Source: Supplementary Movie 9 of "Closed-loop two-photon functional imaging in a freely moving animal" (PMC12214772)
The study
The authors build a two-photon microscope that tracks one neuron in real time while imaging the volume around it in unrestrained, crawling Drosophila larvae.

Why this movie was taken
To test recording from central brain cell bodies, here the Mooncrawler Descending Neurons (MDN), a bilateral pair of command neurons. MDN express GCaMP6f (green channel, calcium-sensitive) and mCherry (red channel, calcium-insensitive reference). Top left: infrared image of the larva, offset for stage motion; pink dots, approximate tracked location; white square, laser artifact; scale bar 1 mm. Bottom left: a trace, apparently the green/red ratio of the tracked cell body, shaded by behaviour (green forward, red backward, black other); bars 1x and 5 s. Right: unregistered maximum-intensity projections (XY, with XZ below and ZY beside), GCaMP6f above, mCherry below; scale bar 50 µm; colour bars are photon rates. Projections cover only the range between dashed lines around the tracked cell body, apparently the dotted outline. The roughly 150 × 150 × 50 µm volume also contains processes and autofluorescent structures, not labelled individually. Printed clock: 2834 to 3415 s.

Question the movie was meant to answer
Can the tracked cell body's fluorescence be followed during free crawling, and does it vary with behaviour?

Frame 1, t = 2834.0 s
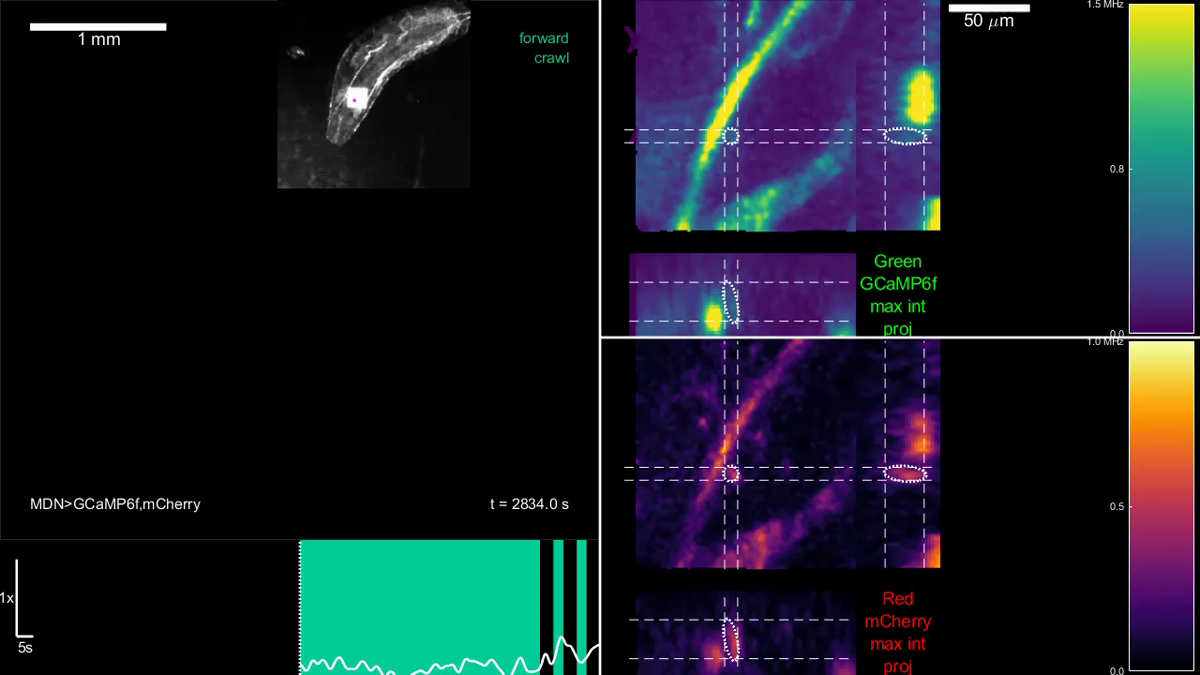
The larva is crawling forward, and the tracked Mooncrawler Descending Neuron (MDN) appears quiet. Larvae advance by passing waves of segmental muscle contraction from tail to head and back up by reversing the wave. Other work shows that MDNs, with cell bodies in the brain and axons descending to the nerve cord, trigger backward crawling: they excite backward-promoting premotor circuits and, through Pair1 neurons, suppress forward ones. An MDN should therefore be less active now than during a retreat.

GCaMP6f brightens when calcium enters an active neuron. mCherry ignores calcium, so dividing by it should correct for the brain shifting inside the moving body. The experiment asks whether the soma's calcium follows the animal's switches in direction.

The outlined cell body is visible with mCherry but barely above background with GCaMP6f, so the neuron is present and its calcium is probably low. The ratio starts near its floor; the trace already drawn ahead of the time cursor stays low through a long forward bout, then rises modestly as that bout breaks up. The much brighter strand beside the soma shines in both channels and looks too thick for a single neurite, so it is probably an autofluorescent structure, perhaps trachea, rather than active MDN.

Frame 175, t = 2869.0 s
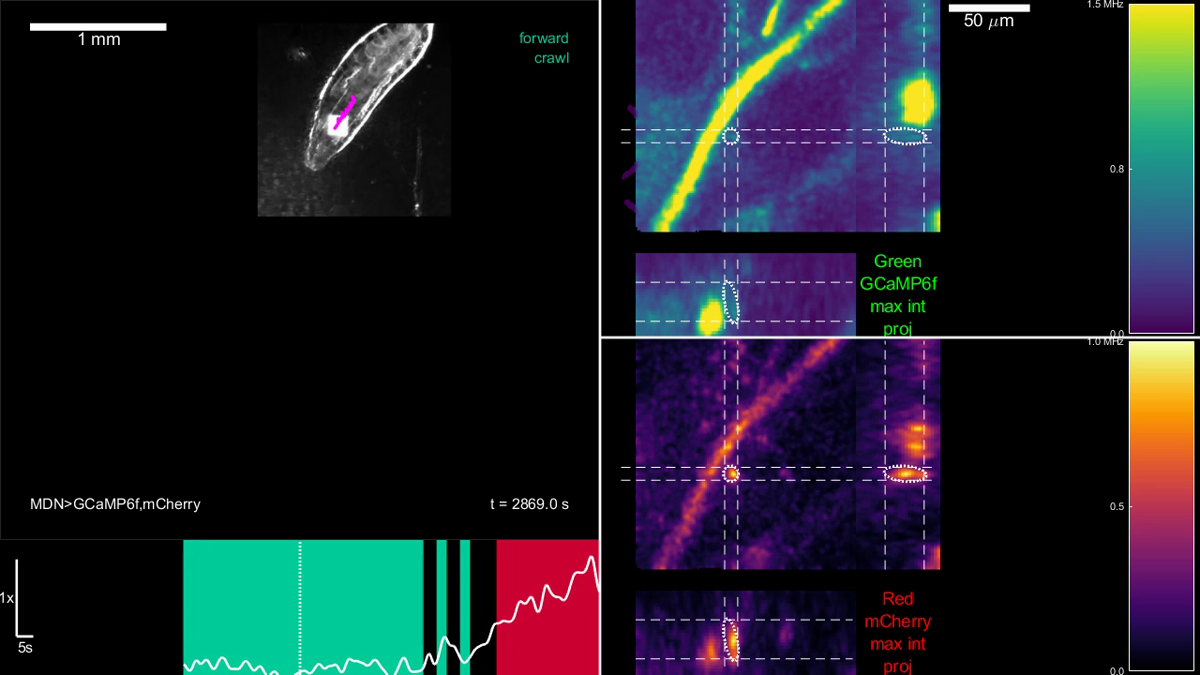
The MDN stays quiet while the larva keeps crawling forward, as expected if forward waves run without this command neuron's drive. Over 35 s the tracked cell body travels only about a quarter of a millimetre headward, so the crawl is slow. The ratio stays near its floor with only small ripples, too small to tie to individual body waves.

The soma is now clearer with mCherry but still barely visible with GCaMP6f. The tracker therefore has the cell, and the missing calcium signal is not a lost target. Because mCherry does not sense calcium, its brightening probably reflects the soma's changed depth or the tissue above it. The neighbouring strand stays bright in both channels while the soma's ratio is low, which further argues against active MDN.

The pre-drawn trace shows the ratio beginning to climb several seconds before the coming backward bout and continuing through it. That timing suggests recruitment before reversal, though one bout cannot show cause.

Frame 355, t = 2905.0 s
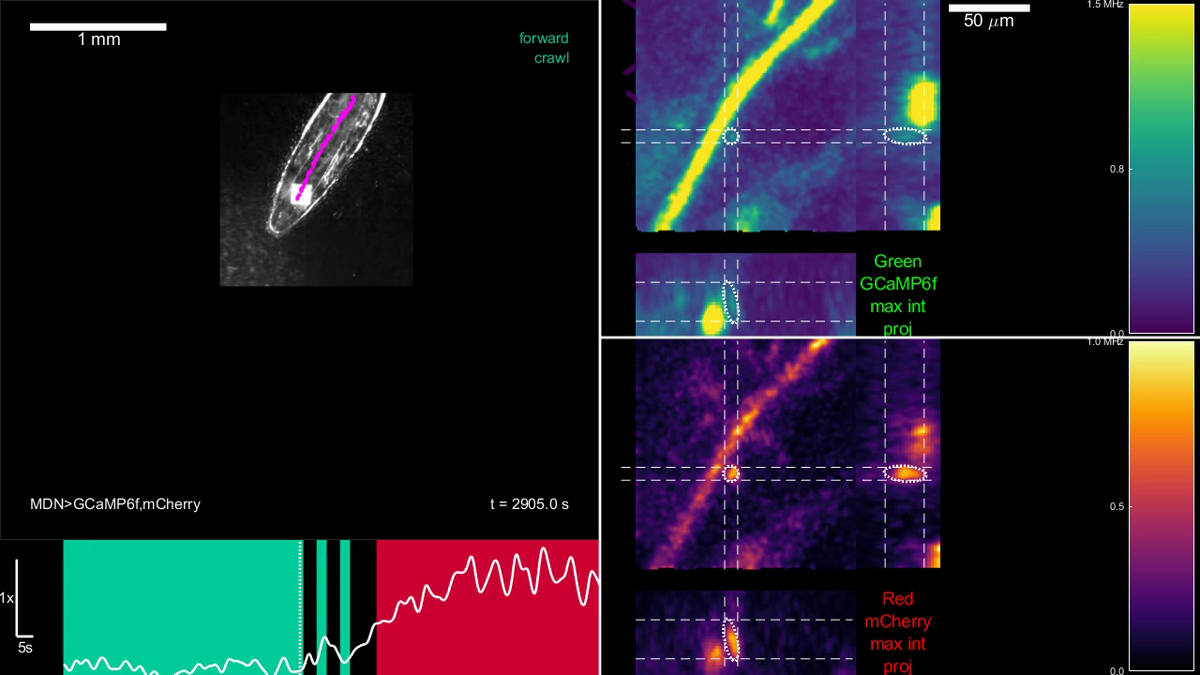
The MDN remains quiet to the end of this long forward bout, although the larva now crawls faster: the soma travels about 0.6 mm headward in 36 s, more than double its earlier pace. Faster locomotion without a rise in the ratio argues that this cell does not track general effort or movement. It also shows that forward travel alone leaves the corrected signal steady, with mCherry still clear in the soma and GCaMP6f barely above background.

The cursor now sits just before forward crawling breaks up. The pre-drawn trace refines the earlier timing: a small bump comes with the break-up, then partly falls, and the sustained climb starts roughly 10 s before backward crawling. That climb continues for tens of seconds, far slower than GCaMP6f's response, so it probably reflects gradually building, sustained drive to the MDN. The later ripples, about 7 s apart, could follow backward waves or residual motion.

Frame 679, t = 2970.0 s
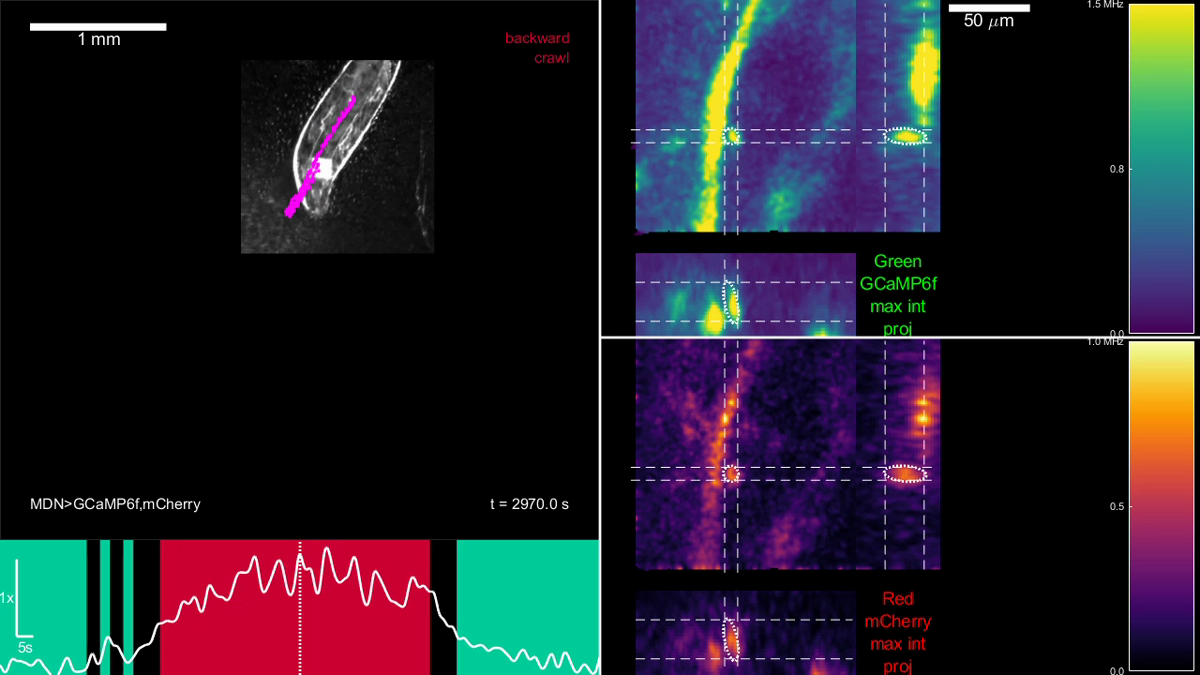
The MDN has become active as the larva reverses, matching its known role as a backward command neuron. After two brief forward attempts and a pause, the larva begins retreating near 2928 s. The ratio has by then reached about half its later level and keeps climbing for about 30 s to a fluctuating plateau. Drive therefore precedes movement but is not complete at reversal; sustained firing probably helps maintain the retreat, though feedback from backward crawling could add to it.

The soma moves roughly 0.4 mm back from its farthest point in discrete steps about 7 s apart, as expected if each step is one backward wave reaching the brain's segment. The ratio's ripples have the same period, and most crest about 1 to 3 s after a step, so they are tied to individual strides. They could be pulses of MDN calcium with each wave, but the front of the body bends and the tissue deforms at each step, so imperfect motion correction could also produce them.

The soma's GCaMP6f signal is now about twice its forward-crawling level, yet its mCherry is no brighter, so calcium entry explains the slow rise better than improved focus. Bending brings the bright strand closer, which could add some contaminating light, but the ratio had climbed before this shift.

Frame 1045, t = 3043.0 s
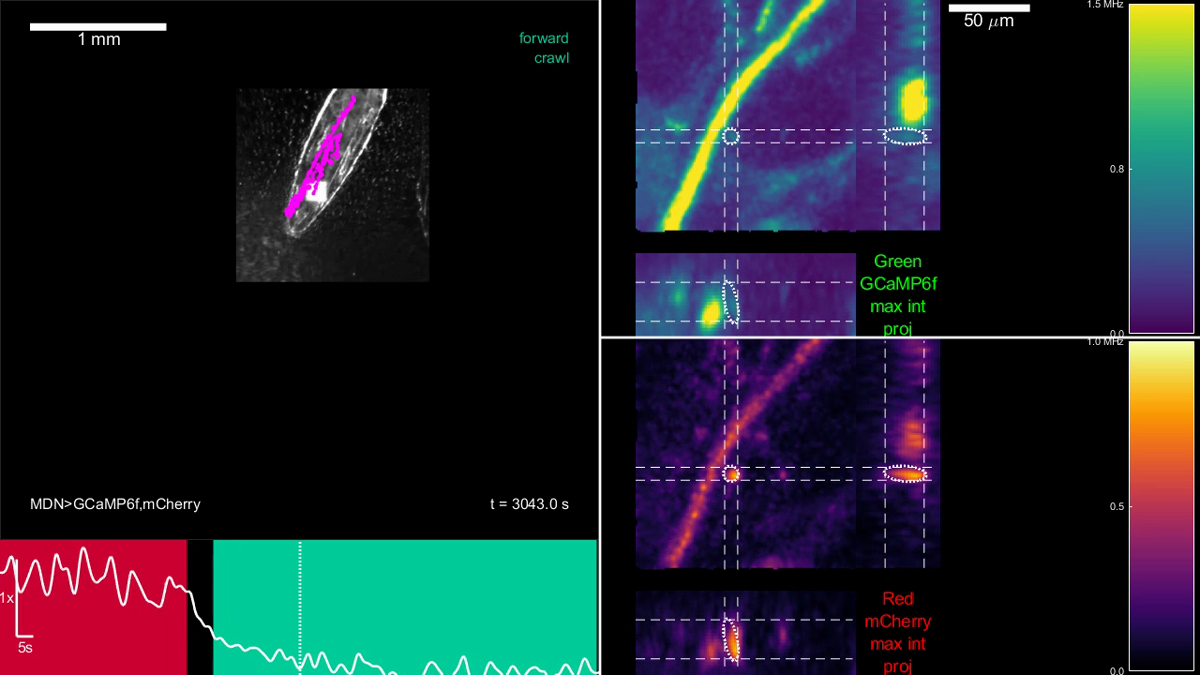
The MDN has shut down as the larva abandons its retreat and crawls forward again. The ratio peaks near 2978 s and drifts down while backward crawling continues, so drive probably weakens before the switch. It is still well above baseline when the retreat ends near 3009 s, then drops steeply through the roughly 8 s pause. Forward crawling resumes near 3017 s with some signal left, which takes about 25 s more to approach the floor. That tail outlasts GCaMP6f's own decay, so low firing or slow calcium clearance probably persists, and forward circuits apparently do not need a fully silent MDN.

The soma's GCaMP6f has sunk almost to background while its mCherry stays bright, so calcium fell and the cell was not lost. The bright strand still lies beside the soma, which weakens my earlier concern about contaminating light.

The ripples also shrink in forward crawling. They could be retreat-linked calcium fluctuations, but motion errors that scale with brightness would shrink too.

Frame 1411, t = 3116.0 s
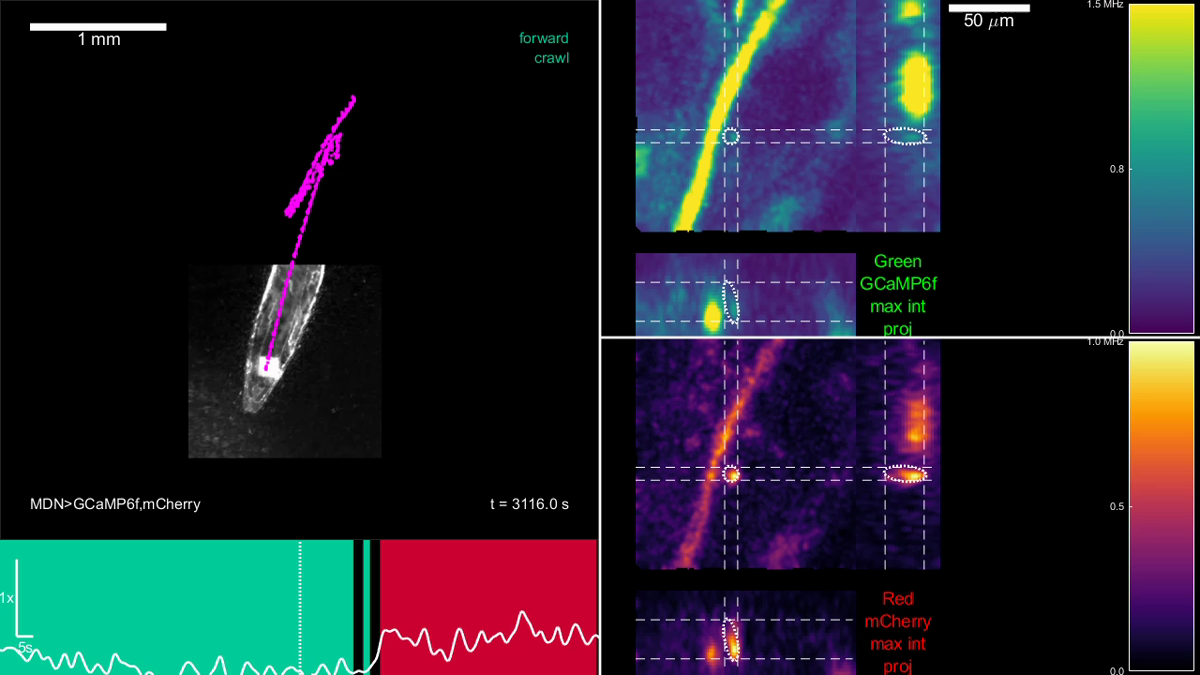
The MDN stays quiet through this forward run, even as the larva speeds up. The soma advances about 1.3 mm in 73 s, and its pace more than doubles, from roughly 10 µm/s early on to nearly 30 µm/s by the end. The ratio only finishes its slow decline and then ripples near the bottom of the plot, where its troughs are cut off. This repeats the first forward bout in the same cell: MDN calcium follows crawl direction rather than vigour. The soma remains bright with mCherry and faint with GCaMP6f, so the tracker still holds the neuron.

The pre-drawn trace shows another retreat starting near 3140 s, after forward crawling breaks up. The ratio begins rising only a few seconds beforehand and levels off within seconds, at roughly half the height reached in the first retreat. MDN recruitment therefore accompanies both reversals, but its lead time and strength vary, probably with the inputs reaching it. A slow build-up is evidently not required.

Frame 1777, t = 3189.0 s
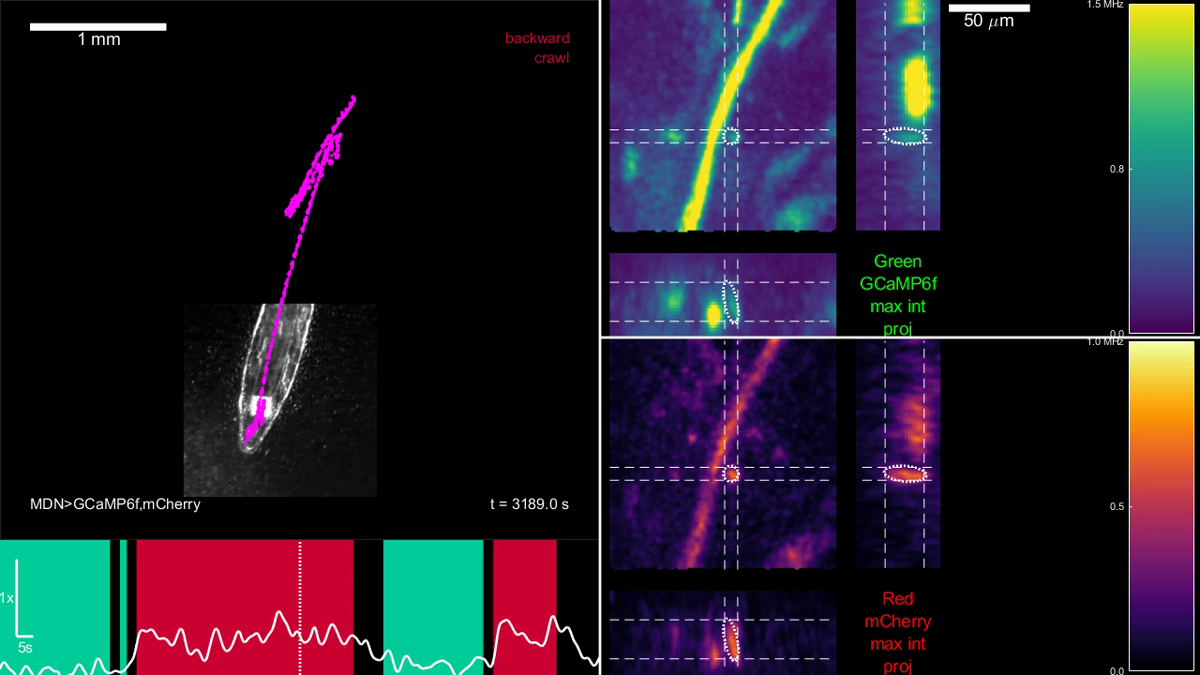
The MDN is active again in a second retreat, but less strongly than in the first. The forward run continues for about 0.45 mm until near 3132 s. The larva then bends its head sharply to one side near 3133 s and straightens within a second or so, makes a brief forward attempt and reverses near 3140 s. Head bends often separate bouts of crawling; this one comes with the ratio still at its floor, so it does not need this cell's calcium.

The ratio starts up only a few seconds before the reversal, jumps within seconds, then fluctuates around a plateau with a modest peak near 3183 s. Sustained MDN drive probably helps maintain the retreat. The soma moves back about 0.2 mm in 50 s, roughly half the first retreat's average pace, in steps 10 to 13 s apart rather than about 7 s. Fewer backward waves would fit weaker drive, but two bouts cannot establish it.

In the soma, GCaMP6f runs about a third above its forward-crawling level through this retreat while mCherry averages the same, so calcium entry explains the rise. The brief mCherry dip at 3189 s is a local fluctuation. A spot beyond the strand has brightened with GCaMP6f; it could be another labelled cell or process, but shifting depth could also explain it.

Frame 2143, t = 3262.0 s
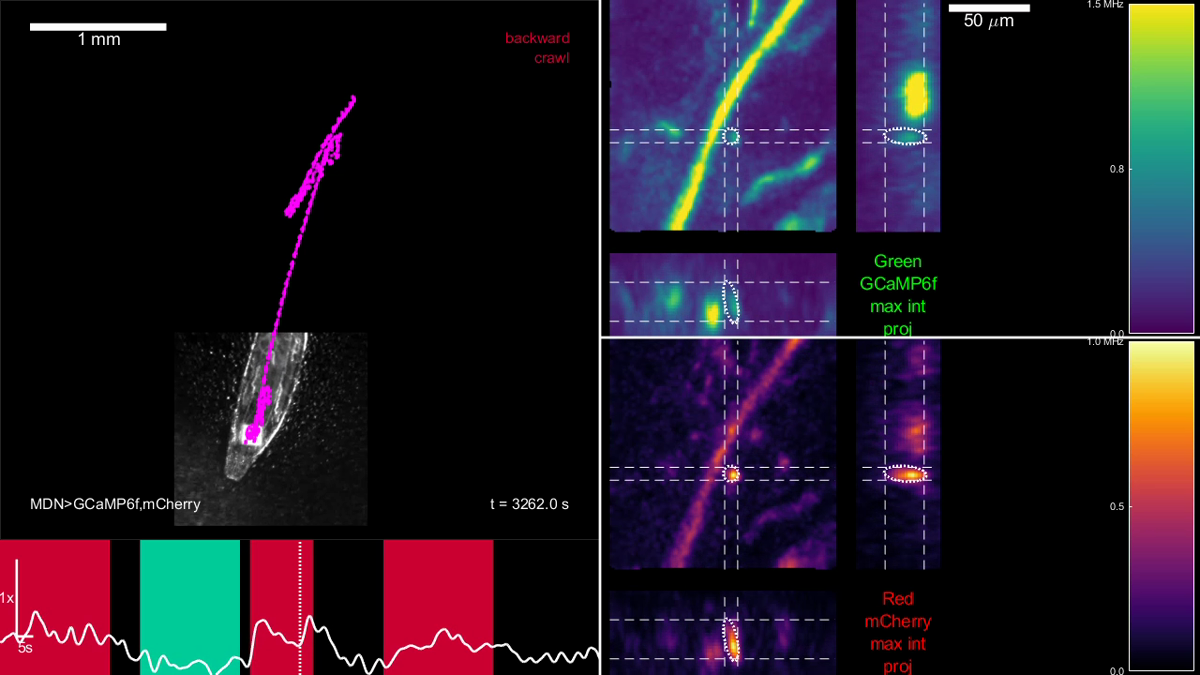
The MDN has completed another off-on cycle, so its calcium has now risen with three separate retreats. Two more backward steps carry the brain about 0.13 mm farther before the second retreat ends near 3205 s. The ratio then falls through the pause and nears its floor during a slow forward run, in which the soma advances only about 0.2 mm. Slow and fast forward bouts both leave this cell quiet, further separating direction from speed.

The third reversal begins near 3247 s, and the ratio climbs steeply within a few seconds, with little lead, which suggests abrupt recruitment. The soma's GCaMP6f rises sharply with it while mCherry does not, so calcium entry is the likely cause. The ratio then sags partway through the bout. GCaMP6f falls but stays clearly above its forward-crawling level as mCherry recovers slightly, so MDN drive has probably eased, with a small contribution from the denominator.

The brain makes no net backward progress between 3250 and 3262 s, so the highest calcium of this bout so far comes without travel. The backward motor program may be engaged but weak, or the first wave may not yet have reached the front of the body.

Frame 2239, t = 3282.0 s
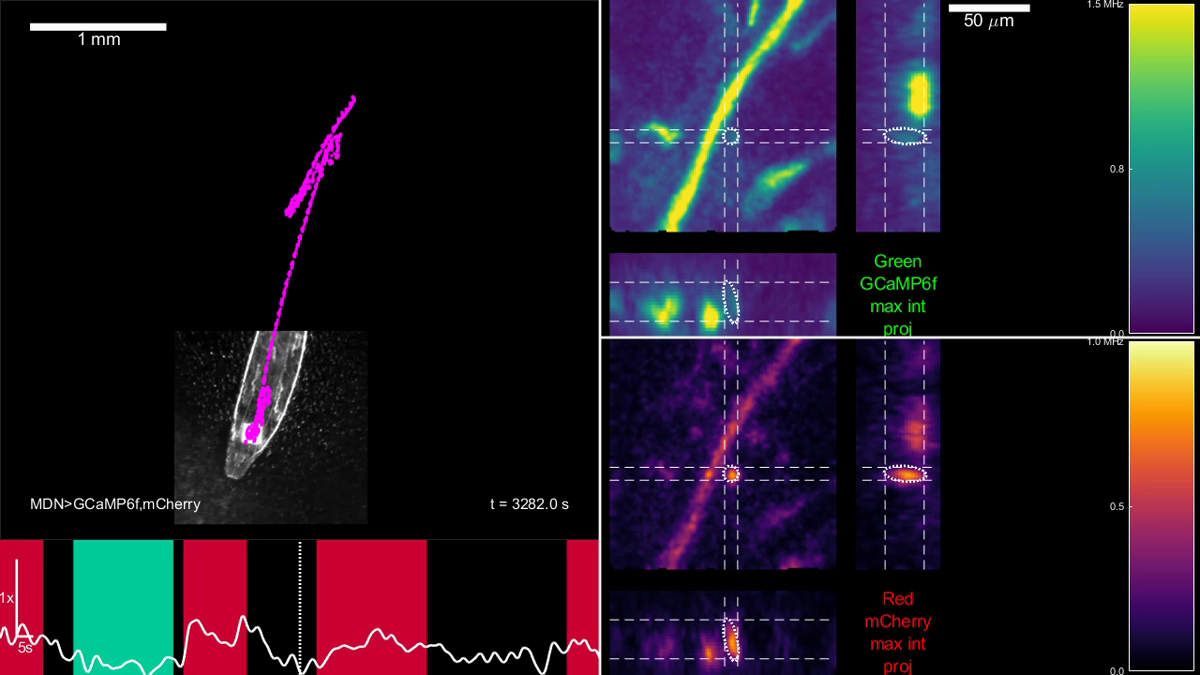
The MDN switches off again as the third retreat ends, this time without any forward crawling. A contraction pulls the brain back about 80 to 90 µm near 3263 to 3264 s, the only clear backward movement of this retreat, and the tissue recovers by 3267 s. The ratio crests near 3265 s, right after this pull, so part of that crest could be motion. It then falls to its floor over roughly 18 s. Low MDN calcium does not require a forward run; loss of backward drive is probably enough.

A second pull of about 60 µm comes near 3271 s, after the scored retreat, and reverses within about 2 s. The strand kinks much as it did in the first, yet the ratio keeps falling. Similar anterior contractions therefore occur with raised and with declining MDN calcium, and they leave almost no net travel.

GCaMP6f in the soma is now back at its forward-crawling level while mCherry is unchanged from the retreat, so the fall reflects a real drop in calcium. The spot beyond the strand stays bright with GCaMP6f while this cell is silent, so it is not simply following the tracked MDN.

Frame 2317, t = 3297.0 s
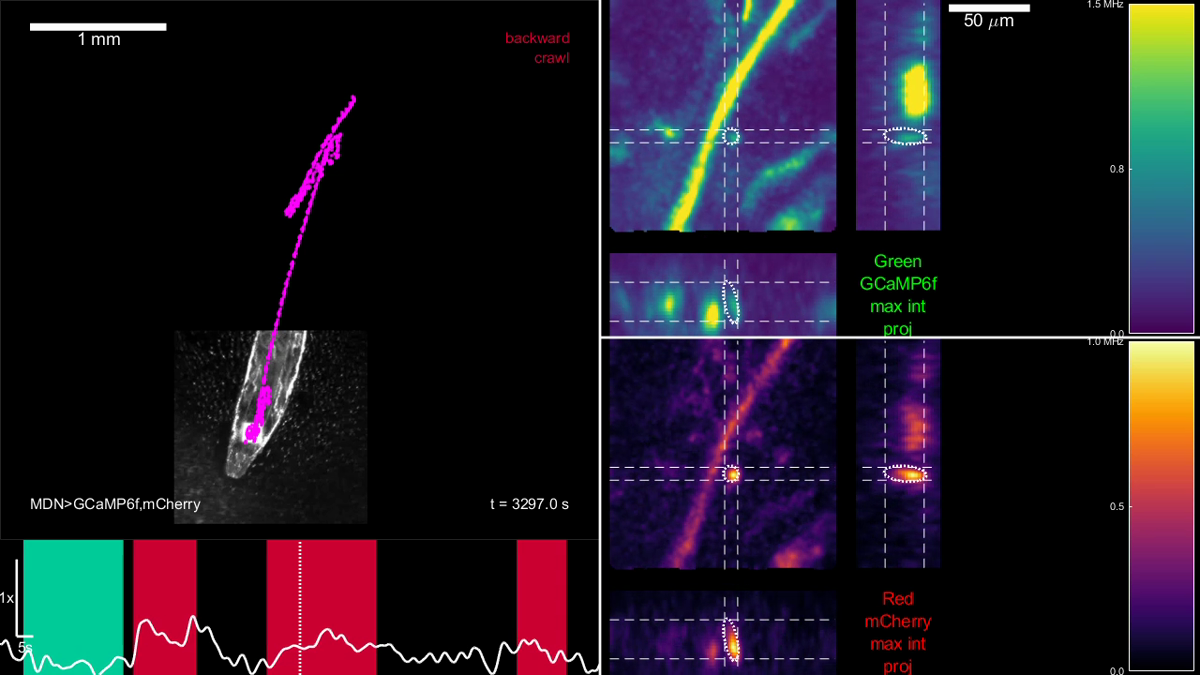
The MDN is being recruited again as the larva begins its fourth retreat, but modestly and with no visible lead. A contraction pulls the brain back about 40 µm from 3286 to 3288 s, straddling the scored onset near 3287 s, and it has returned by 3289 s. The ratio is still near its floor then and climbs over about 8 s to a low shoulder. This slow start contrasts with the abrupt rise in the third retreat, so the same behavioural switch can come with quite different MDN drive. Other inputs, or MDN cells not tracked here, may help start some reversals.

In the soma, GCaMP6f is slightly brighter while mCherry is about the same, so calcium is probably rising. The change is small, however, and the tissue is nearly still by this time, so it is not simply a response to the pull.

The brain otherwise makes no net progress. The backward program seems engaged but produces little travel, perhaps because the waves are weak or the body slips.

